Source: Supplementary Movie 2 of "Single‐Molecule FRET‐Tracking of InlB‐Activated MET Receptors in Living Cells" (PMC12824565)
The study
The authors add fluorescent InlB, a bacterial ligand that binds the receptor MET, to living human U-2 OS cells and use single-molecule FRET with particle tracking to study ligand-bound receptors in the plasma membrane.

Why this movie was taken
It is an example trajectory. InlB labelled at its "tail" site carries either Cy3B (donor) or ATTO 647N (acceptor), 30 nM each. The basal membrane was bleached, left dark for 1 min, then filmed by TIRF at room temperature with donor (561 nm) excitation only. Acceptor signal therefore mainly reports energy transfer, which needs the dyes within about 10 nm. Left: image, apparently donor green and acceptor red; a circle marks the followed particle. Right, top to bottom: its x and y position, relative intensities (donor green, acceptor orange/yellow) and FRET efficiency E (blue). Integration time 40 ms; the clock runs from 24.12 to 27.80 s. Scale bar 1 µm.

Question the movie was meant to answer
How do the donor and acceptor signals, FRET efficiency and position of a single labelled particle behave over time?

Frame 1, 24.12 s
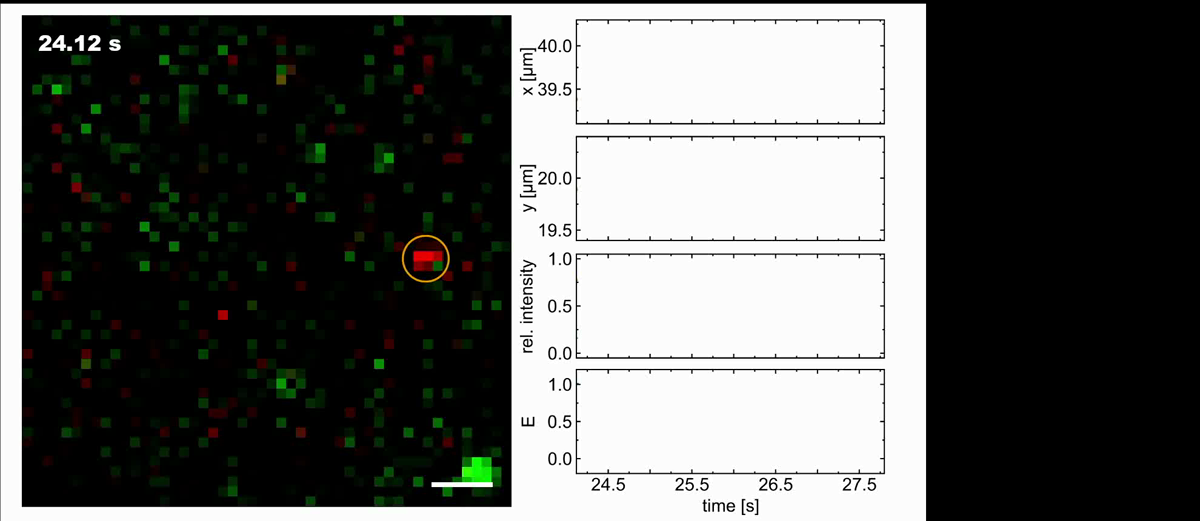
The system is the basal plasma membrane of a living U-2 OS cell, where MET, a receptor tyrosine kinase, moves within the lipid bilayer. *Listeria* uses InlB to bind MET's extracellular part and trigger its own uptake. From other work, activation goes with pairing of two InlB-bound receptors into a 2:2 complex, which lets the intracellular kinase domains phosphorylate each other and start signalling. Here each InlB carries either Cy3B or ATTO 647N at its tail site, so a complex holding one of each can transfer energy, while single ligands and same-dye pairs cannot. Bleaching thinned the labelled population, and in the dark minute fresh ligand-receptor complexes probably diffused in or formed, sparse enough to follow singly.

The circled particle appears to be a mixed-dye MET dimer already transferring energy efficiently: ATTO 647N emission is strong under Cy3B excitation, with very little Cy3B emission alongside. Direct acceptor excitation could add a little, so a matched donor and acceptor change would be the firmer proof. A bright Cy3B-only particle near the scale bar shows no transfer; it could be a monomer, a donor-donor pair or a dimer whose partner is dark. Most isolated faint pixels are probably noise. The traces are still empty, so mobility and stability are not yet known.

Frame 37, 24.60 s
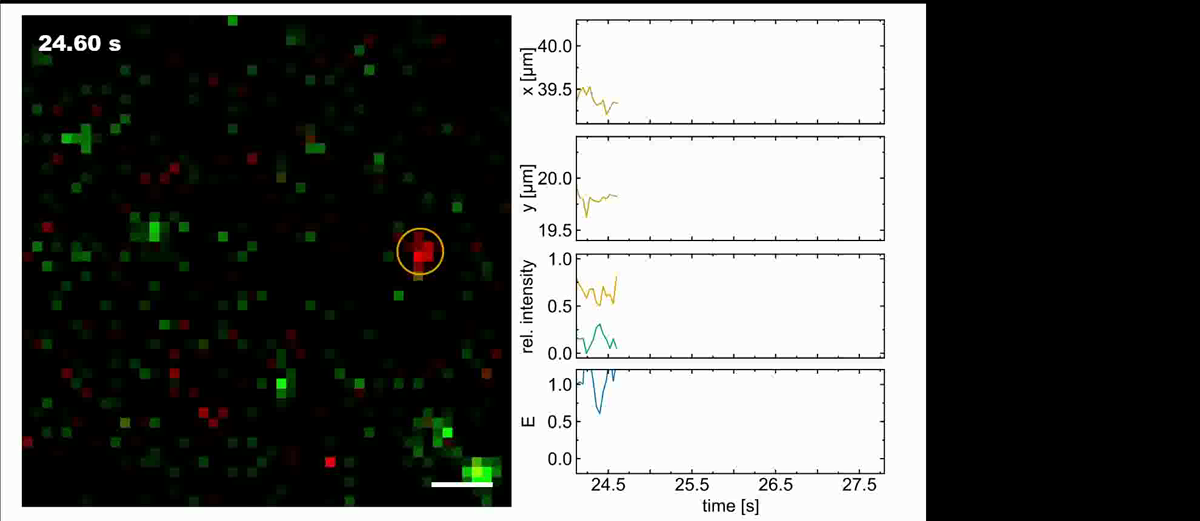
The followed MET complex keeps its donor and acceptor close together for the whole half second, as expected for a mixed-dye dimer that is holding rather than forming or separating. ATTO 647N emission stays at about 0.5-0.8 and Cy3B at 0-0.3, so E is mostly near or above 1; values above 1 are correction and photon noise. Around 24.4 s Cy3B rises while ATTO 647N falls and E dips to about 0.6, then all recover. This hints at the matched change expected of real transfer, but ATTO 647N also dips without Cy3B rising, so a brief conformational change or dye reorientation cannot be separated from noise.

The complex shifts by only 0.1-0.3 µm, jittering as it goes, so it moves slowly and locally, perhaps slowed by actin or neighbouring proteins. The Cy3B-only particle by the scale bar stays almost fixed, and a dimmer one below the membrane patch's centre keeps reappearing in place, so it is probably a real donor-only ligand.

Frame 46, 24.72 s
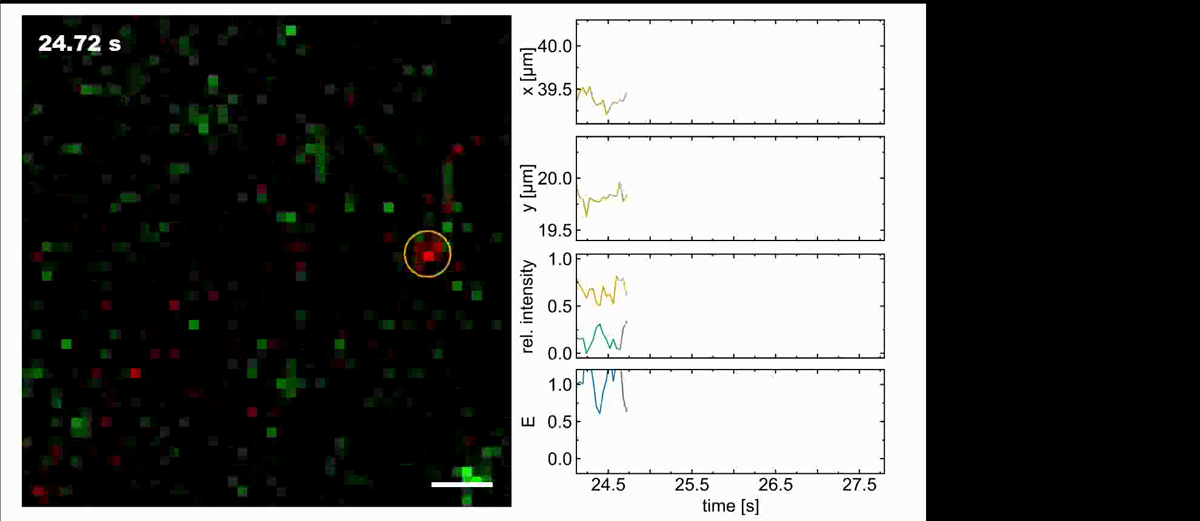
The followed MET complex is still transferring energy, but its efficiency dips for a second time: E falls from above 1 to about 0.65. Cy3B emission climbs from near 0.05 to about 0.33, while ATTO 647N first holds near 0.8 and only then drops to about 0.6. The last step is the donor-up, acceptor-down change expected of real transfer, so it modestly supports a mixed-dye dimer. Because Cy3B rises before ATTO 647N falls, photon noise clearly contributes too.

Separation is unlikely, since ATTO 647N still outshines Cy3B. If the dip is real, it needs only a small change in dye spacing or orientation, such as flexing of the InlB-MET ectodomains, because transfer varies steeply with distance. Its depth matches the earlier, reversible dip.

The complex wanders only about 0.1 µm, with y rising briefly and returning, which fits slow local diffusion plus localization error. The donor-only ligand by the scale bar also remains in place.

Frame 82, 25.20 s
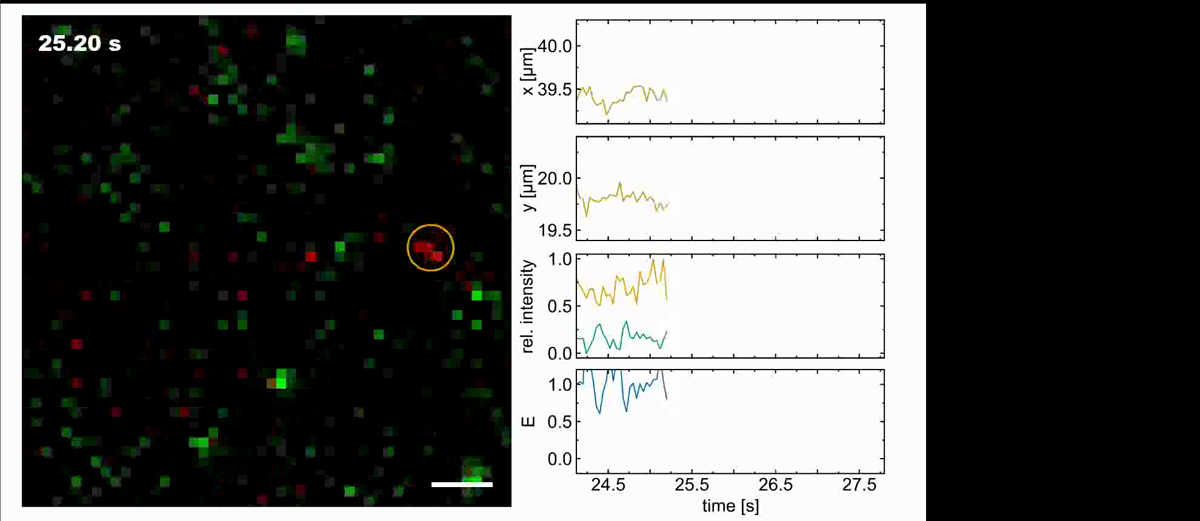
The MET complex came through the second dip intact: its efficiency recovered within a few frames and then stayed mostly at about 0.8-1.0 before briefly exceeding 1. Cy3B fell from about 0.33 to 0.1-0.2, so the tail-site dyes returned to close range. A lasting separation would have left the donor bright, so this favours a stable mixed-dye dimer with brief fluctuations.

ATTO 647N then brightened to about 1.0 twice, without a comparable fall in Cy3B. That is more likely photon noise or a change in excitation, perhaps from small membrane height changes in the TIRF field, than tighter pairing. The latest point drops to E of about 0.8 as ATTO 647N falls and Cy3B edges up, but one point cannot establish a conformational change.

The complex still covers only 0.1-0.2 µm, so it remains locally confined over about a second. The donor-only particle by the scale bar loses more than half its brightness between 24.68 and 24.76 s and stays dim, while the one below the centre does not dim lastingly. That step suggests it carried at least two Cy3B ligands, possibly a donor-donor MET dimer, and that one bleached or left.

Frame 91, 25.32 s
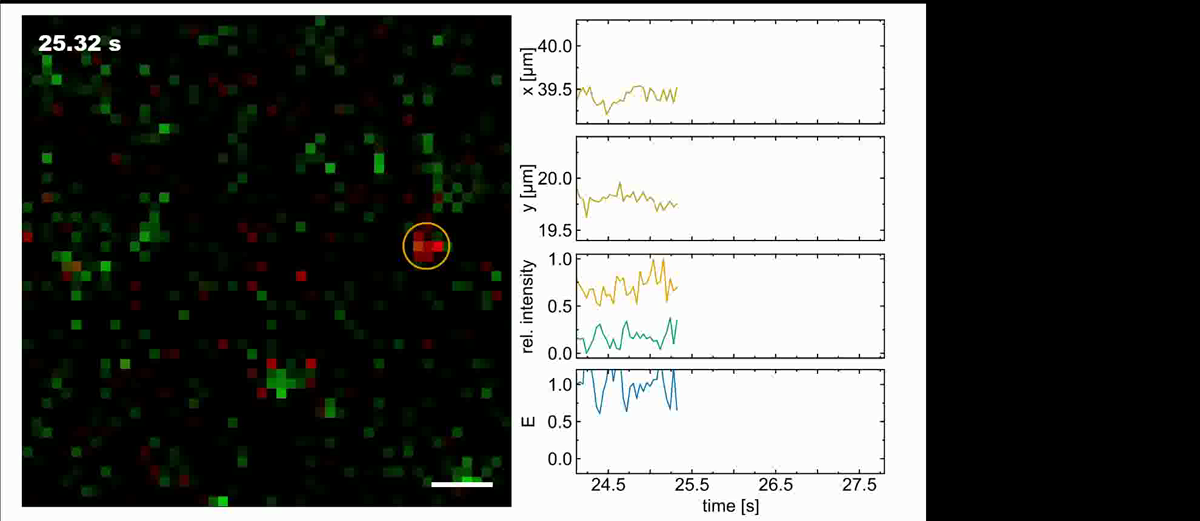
The MET complex stays paired, but its apparent transfer efficiency now swings almost from one exposure to the next. E continues down to about 0.65, jumps above 1, then returns to about 0.65 within 0.12 s. Cy3B drives most of this, rising to about 0.37, falling near 0.1 and rising again to about 0.35.

ATTO 647N does not mirror those steps. It brightens when Cy3B brightens and dims when Cy3B dims, opposite to the exchange expected if the dyes moved apart and back. Photon noise, background or shared changes in TIRF excitation therefore explain these swings better than repeated flexing of the ectodomains. This also weakens the case that the earlier dips to similar depth were a distinct conformation, although 40 ms exposures could blur faster motion.

ATTO 647N at about 0.7 still outshines Cy3B, so dissociation remains unlikely. The complex jitters by only 0.1-0.2 µm, still locally confined.

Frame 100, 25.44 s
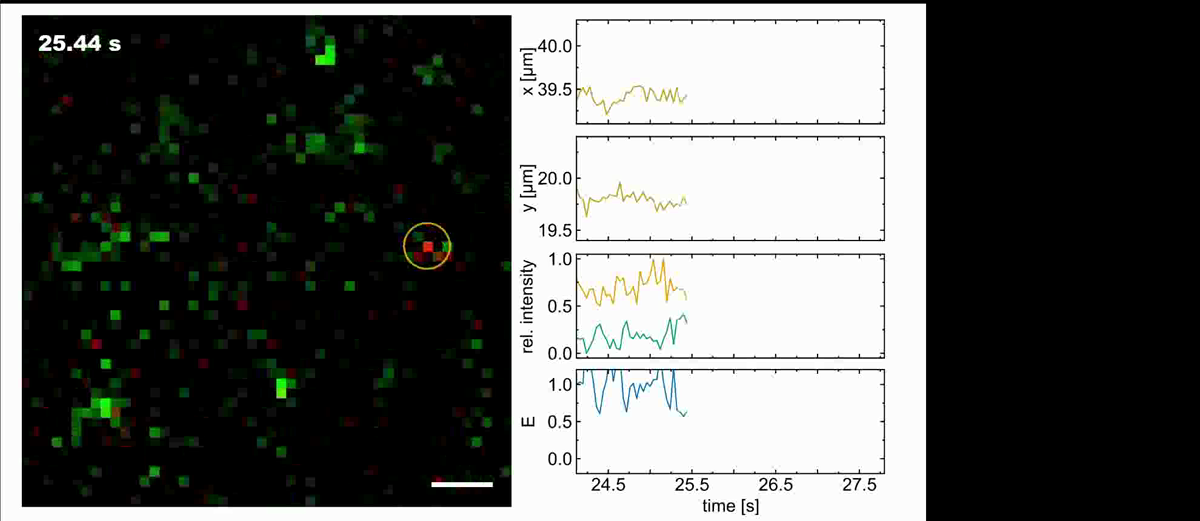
The MET complex now shows a lower apparent transfer efficiency instead of rebounding: E holds at about 0.57-0.65 for four consecutive exposures, the longest low stretch so far. Cy3B climbs to about 0.4, its highest value yet, while ATTO 647N averages about 0.67, close to its level in the first second. Weaker transfer should cost ATTO 647N roughly what it gives Cy3B, so extra donor light, such as an unpaired Cy3B ligand drifting close by, fits this stretch better than a change in dye spacing. A modest change in spacing or dye orientation is still possible, since photon noise could hide part of the acceptor loss. In the newest exposure both dyes dim together, which looks like shared noise or excitation change.

ATTO 647N at about 0.57 still exceeds Cy3B, so the pair has not separated, and the complex moves only about 0.1 µm.

The donor-only ligand by the scale bar has faded almost from view in the last two exposures, through blinking, bleaching, departure or noise. The one below the centre persists. A bright new Cy3B-only particle appears at the edge of the patch in the newest exposure, about 3.5 µm from the followed complex, so InlB has landed, moved into view or switched back on there.

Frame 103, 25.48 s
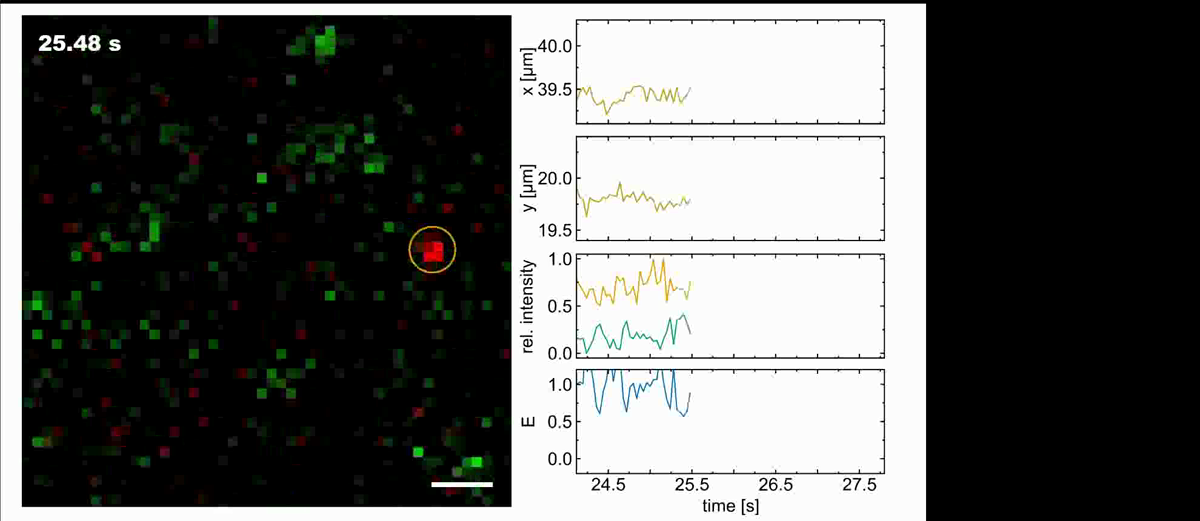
The MET complex leaves its low-efficiency stretch in a single exposure, with E rising from about 0.63 to 0.9. Cy3B falls from about 0.33 to 0.2 while ATTO 647N climbs from about 0.57 to 0.75. This opposite change is what real energy transfer predicts, and a shared shift in TIRF excitation would not produce it. The complex now shows compact acceptor signal with almost no donor pixels around it, so the tail-site dyes are still within transfer range and the pair did not come apart. Brief flexing or dye reorientation in an intact dimer fits, as does a stray Cy3B ligand moving away, though that would not by itself brighten ATTO 647N. One step of this size could still be partly photon noise.

The complex moves about 0.1 µm in x, within its earlier local range. Donor signal is back near the scale bar, so the ligand there probably blinked rather than bleached, although a newcomer is possible. The one below the centre has dimmed to scattered pixels.

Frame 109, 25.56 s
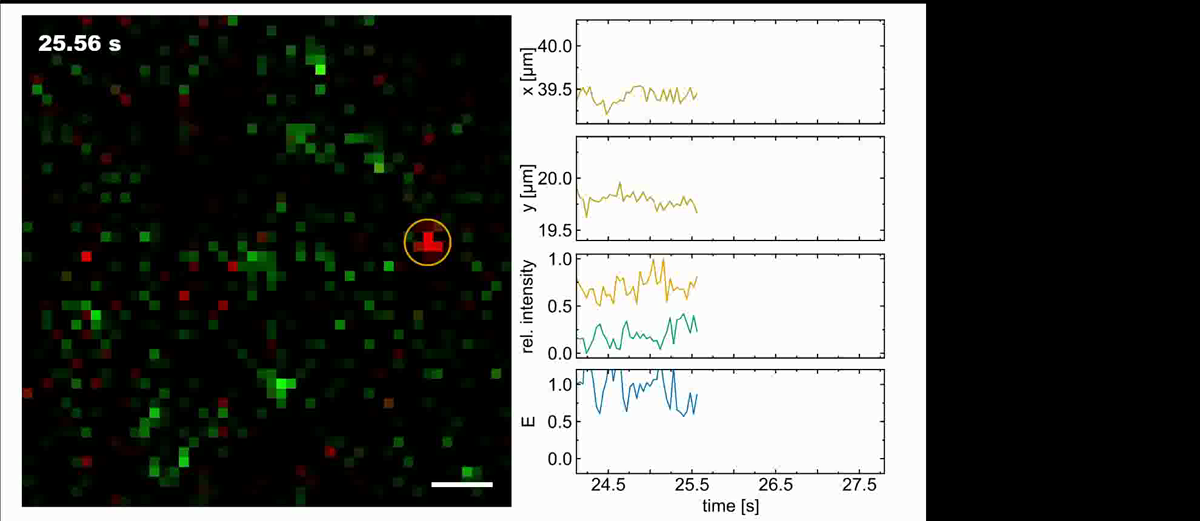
The MET complex has not settled back into its high-transfer state: E drops to about 0.6 at 25.52 s and returns to about 0.87 in the next exposure, so the recovery I described at 25.48 s was not a lasting exit from the low stretch. Cy3B rises to about 0.4 and falls to about 0.23 while ATTO 647N eases and then climbs to about 0.8. This opposing exchange in both steps again supports a mixed-dye pair, although single-exposure reversals remain close to photon noise.

Since about 25.2 s, Cy3B has mostly been higher than in the first second, so average transfer may have slipped slightly. Flexing, dye reorientation or extra donor background could explain that, but strong ATTO 647N emission argues against separation.

The complex steps only about 0.1-0.15 µm, mostly in y, so it stays local. The donor-only ligand below the centre is bright again near its old place, so its dimming was probably blinking or noise rather than loss.

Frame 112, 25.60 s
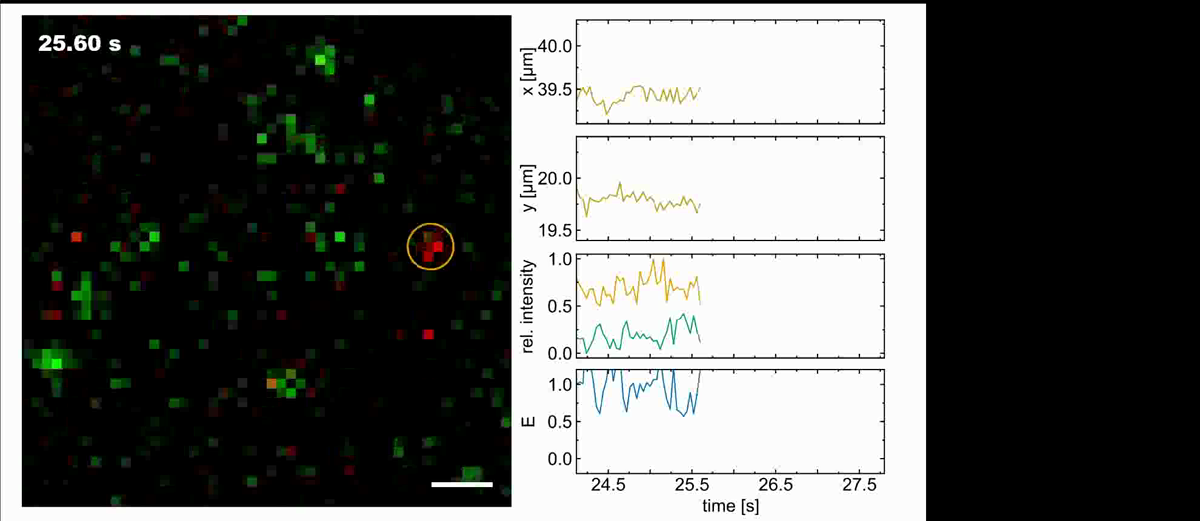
The MET complex is still a close mixed-dye pair, but the jump in E from about 0.87 to above 1 in this single exposure does not mean the dyes moved closer. Cy3B falls from about 0.23 to 0.12, and ATTO 647N also falls, from about 0.8 to 0.5, near its lowest level so far. Tighter pairing should brighten the acceptor as the donor dims. A joint loss points instead to photon noise, a brief acceptor dimming or slightly weaker TIRF excitation, with E pushed up because so little donor signal remains. Cy3B's return to its first-second range weakens my suggestion that average transfer had slipped, though one point cannot settle it.

The complex shifts by only about 0.1 µm, still within its local range. The donor-only ligand below the centre stays in place but is dimmer and patchier; the acceptor-like pixel beside it is too isolated to indicate a new dimer.

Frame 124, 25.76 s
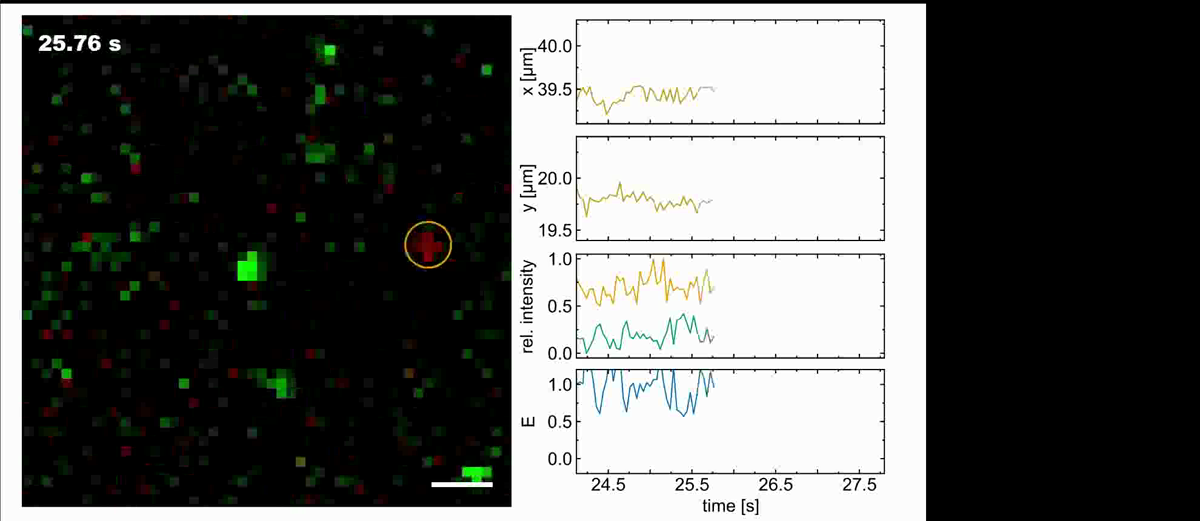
The followed MET complex has returned to high transfer and stays there: E runs between about 0.85 and above 1 over these four exposures, with Cy3B at only about 0.1-0.27. This further weakens my suggestion that average transfer had slipped. ATTO 647N recovers from about 0.5 to nearly 0.9, then eases to about 0.7, so its drop at 25.60 s was transient, not acceptor bleaching. Cy3B rises and falls alongside ATTO 647N, which again suggests shared noise or excitation changes rather than a change in dye spacing.

The complex barely moves, with x almost flat near 39.5 µm and y changing by about 0.1 µm, still within its local range.

Elsewhere, a bright Cy3B-only particle appears near the centre of the patch in the newest exposure, with no clear precursor there. InlB may have landed from solution, or a dark Cy3B may have switched back on; one exposure cannot show whether it is receptor-bound. The donor-only ligands below the centre and by the scale bar remain.

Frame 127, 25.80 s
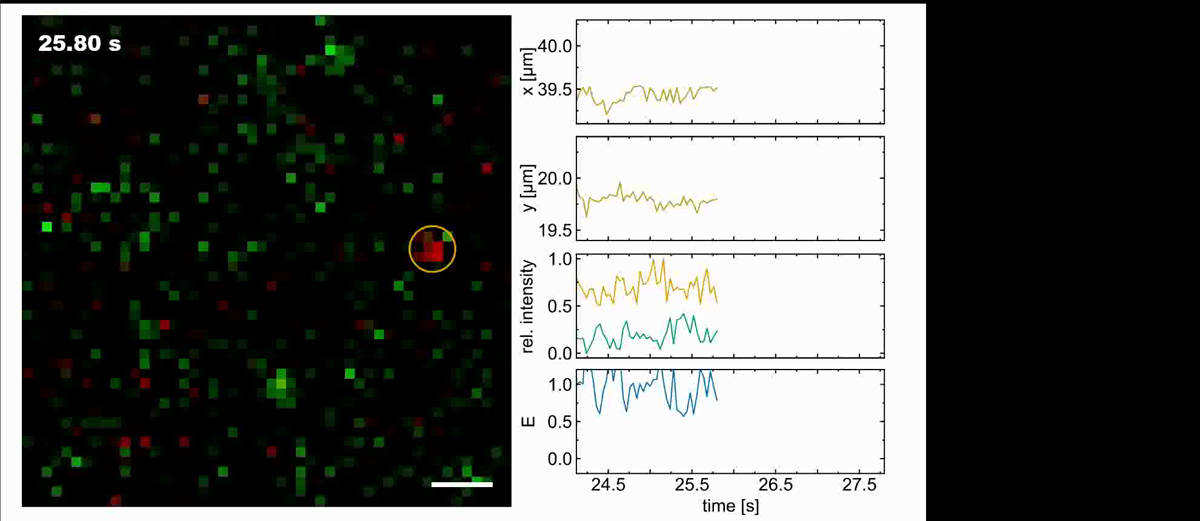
The MET complex is still a close mixed-dye pair, though its apparent efficiency slips from above 1 to about 0.78. ATTO 647N drops from about 0.7 to 0.53 as Cy3B rises slightly to about 0.23. The opposing directions fit slightly weaker transfer, but both values lie within this particle's usual scatter, and a stray donor pixel at its edge may contribute. Compact acceptor emission argues against separation, and the complex moves less than 0.1 µm.

The bright Cy3B-only particle near the centre has vanished after one exposure, so it gave no sign of stable receptor binding. Freely diffusing InlB should smear over microns in 40 ms, so its compact spot suggests a ligand held only briefly, at the membrane or the glass, before release or bleaching. A blinking Cy3B is equally possible.

The donor-only ligand by the scale bar has faded to a few dim pixels, perhaps blinking again, while the one below the centre persists; its single mixed-signal pixel is too little to indicate pairing.

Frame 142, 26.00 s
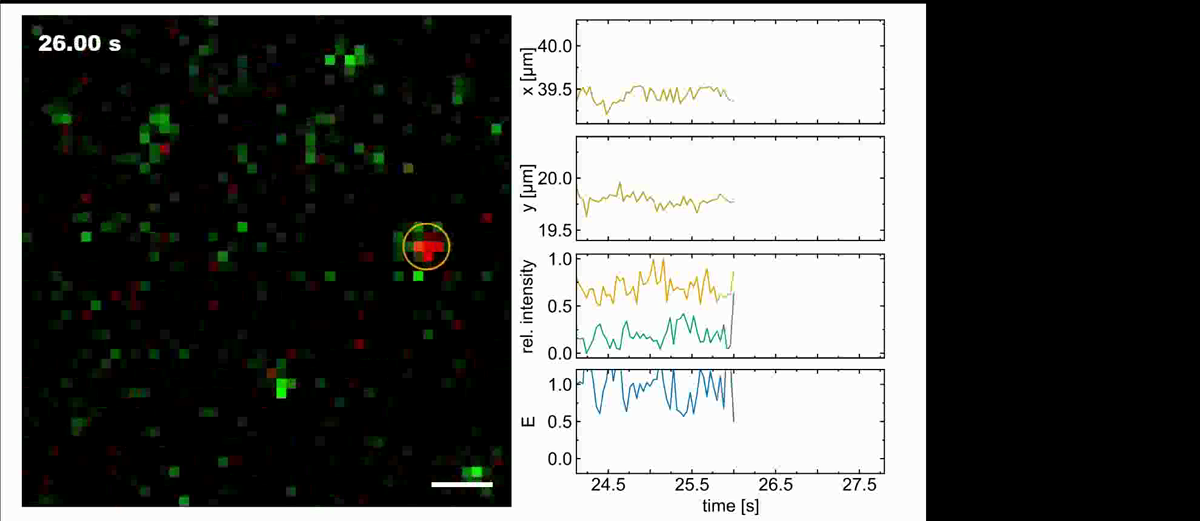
The followed MET complex keeps its mixed-dye pair through this interval, but in the last exposure Cy3B jumps from about 0.07 to 0.63, its highest value yet, and E falls from above 1 to about 0.5, its lowest. Separation is a poor explanation, because ATTO 647N brightens too, from about 0.65 to 0.85. The donor pixels lie around the flanks of a still compact acceptor spot, so a second Cy3B ligand, perhaps on another receptor, has probably come alongside or landed there, adding donor light without changing the pair's spacing. Stronger local excitation could brighten both dyes but should not lower E this much. One exposure cannot show whether it is passing by or associating.

Before that, E swung between about 0.7 and above 1 with ATTO 647N nearly flat, as in earlier noise. The complex drifts about 0.1 µm in x, still locally.

The donor-only ligand by the scale bar is bright again, so its fading was probably blinking; the one below the centre persists.

